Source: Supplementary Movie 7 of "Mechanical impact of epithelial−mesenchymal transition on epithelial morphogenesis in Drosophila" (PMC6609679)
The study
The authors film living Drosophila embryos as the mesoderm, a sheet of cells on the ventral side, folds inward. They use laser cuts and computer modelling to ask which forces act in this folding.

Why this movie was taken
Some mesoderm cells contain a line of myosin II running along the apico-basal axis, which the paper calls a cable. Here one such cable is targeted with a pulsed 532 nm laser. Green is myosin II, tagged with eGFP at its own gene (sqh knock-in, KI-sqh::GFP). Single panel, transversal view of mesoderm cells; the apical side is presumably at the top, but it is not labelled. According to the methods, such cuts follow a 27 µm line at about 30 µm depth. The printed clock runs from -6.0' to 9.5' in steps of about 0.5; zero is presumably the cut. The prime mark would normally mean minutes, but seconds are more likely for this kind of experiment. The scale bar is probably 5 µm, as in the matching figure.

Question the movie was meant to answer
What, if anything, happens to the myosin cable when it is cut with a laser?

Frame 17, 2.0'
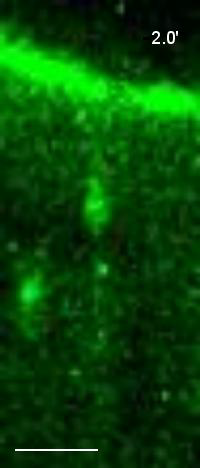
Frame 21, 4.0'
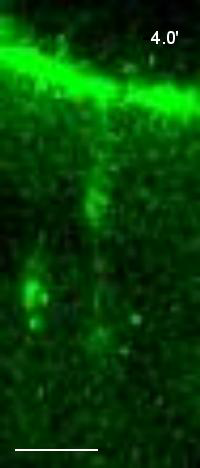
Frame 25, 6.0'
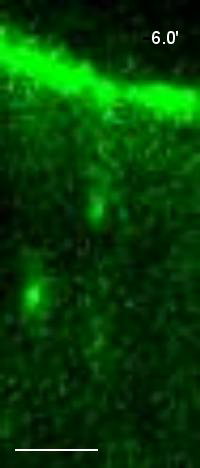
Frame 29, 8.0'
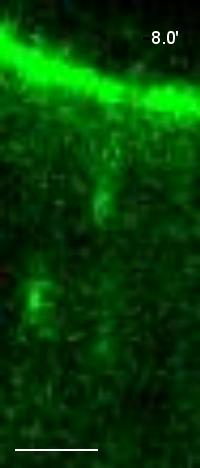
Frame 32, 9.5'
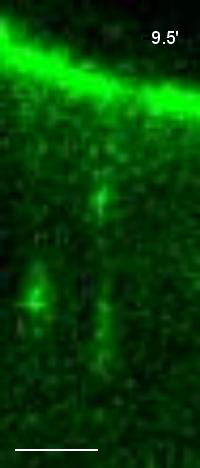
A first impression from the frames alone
Slow, basally weighted opening of the cable gap, continuing after the laser specks fade. Frames: a gap of about 1 µm at 2.0' becomes about 2 µm by 5-6' and about 3 µm at 9.5'. The apical segment's bright core hardly moves, while the basal segment is finally seen deeper than the original tail. Much of the late opening follows the fading of the laser-like specks (after 5.5') and the levelling off of the cytoplasmic dimming, so continued bleaching explains it less well. Inference: severed ends may separate against strong drag, with the apical piece held by the apical junction or lateral cortex and the basal end freer. Basal tissue movement (the neighbouring cluster also descends, by a little under 1 µm), focus change and loss of faint bleached myosin remain alternatives.

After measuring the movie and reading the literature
Cut myosin cable gap widens, mostly downwards
In one filmed fly embryo cell, the gap made by a laser in a myosin line widens over ten seconds, mainly away from the cell's outer surface, as the paper already plots, but tissue drift and fading of the cut edge account for part of it and true springing apart is not proven by this movie.

The tests that would settle whether the cable springs apart (bleach-only laser power, a second marker in the same cell, a z-stack) cannot be run on this single-channel movie of one cable. What follows is about that one cable.

When a line of myosin under tension is cut, its ends should move apart. The first reader saw the gap grow slowly, more towards the basal side. This is in the pixels: the gap measures 0.7, 1.5, 2.1 and 3.0 µm in successive four-frame windows from clock 2.0 to 9.5, and late growth is almost all at the basal edge. That it goes on after the laser is less secure. Specks end by clock 6, and later growth is 0.7-0.9 µm with p of 0.06-0.07.

How much is mechanical release is unclear. A neighbouring cluster was already descending at 0.056 µm/s before the cut and at 0.082 µm/s after it, 0.9 µm in all. With this removed, the basal peak moves 0.5 µm, near the noise, and the basal median not at all. The cluster lies beneath the same probable cut line, so it is an imperfect reference. Part of the late retreat is dimming of faint myosin beside cytoplasm that has lost 35-40% of its signal. A steep bleaching model even opens a gap of the size seen at 2 to 5.5, though not the later one.

Bleaching with drift is nonetheless not enough: it predicts at most 1138 units of basal signal at the end, against 2024 measured, and off-cable strips show no rise. Myosin was carried basally, compacted or recruited there, or a tilted cable came into focus. I favour a modest, probably early release (early basal rise p=0.022) with drift and signal loss on top. Strong drag and a firmer apical anchor are untested.

The observation is not new. Figure 5a appears to show this very movie, and its kymograph draws the gradual opening, with a flat late apical edge and a basal edge still descending after the marked cut ends. Figure 5c plots basal release in 11 cable-cut and 11 membrane-cut embryos, and the authors report recoil in all 11. The same group found recoil in 13 of 14 cut cables of leg discs. What remains is a caution on reading release from gap edges. None of the three other movies opened shows a single-cable cut, so nothing here could be repeated.

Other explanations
1. Bleaching and loss of bound myosin alone (about 15%). For: most signal near the cut is lost (3438 to 790 at y 230-290, only part reappearing below); steep-bleaching model opens a gap. Against: it cannot raise basal signal; cytoplasm at the cut recovers (0.43 to 0.56) while the gap grows.
2. Tissue drift or focus change as main cause (about 25%). For: pre-cut drift; cable shifts sideways about 11 px; a tilted cable coming into focus could brighten basally. Against: 0.9 µm of drift moves both ends and does not make a 3 µm gap; drift-corrected basal signal still rises. The neighbour lies under the same probable cut line, so is an imperfect control.
3. Recruitment or compaction of myosin in the basal stump: fits a gain without movement; inseparable here from transport, and can occur together with release.

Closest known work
Nearest: PMC6609679 (source, opened): same experiment, apparently same movie, asymmetric gradual opening drawn and basal release counted. PMC6658619 (passages read): same group, apico-basal myosin cables of apoptotic leg disc cells; rapid retraction, recoil in 13/14 cable cuts against 3/17 control cuts, apical surface recoil and usually basal movement of the nucleus; different tissue, registered images. PMC6218478 (passages read): wing disc lateral interfaces recoil more in folding cells. Others by title and abstract only. Left as new: only a measuring caution from one cable (pre-cut drift, gain of basal signal).

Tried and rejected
Half-maximum edges of the faint basal segment: too noisy (sd up to 25 px), replaced by thresholds. Bleaching with drift, at three steepnesses, as sole cause: rejected on basal signal, but not on the existence of a gap. Cable leaving the strip: three strip widths and a strip-free sum keep the rise. Off-cable strips show no rise. My earlier wording that growth after the laser was confirmed is withdrawn: p=0.06-0.07. Duplicate frames: none, all differences 11-13.

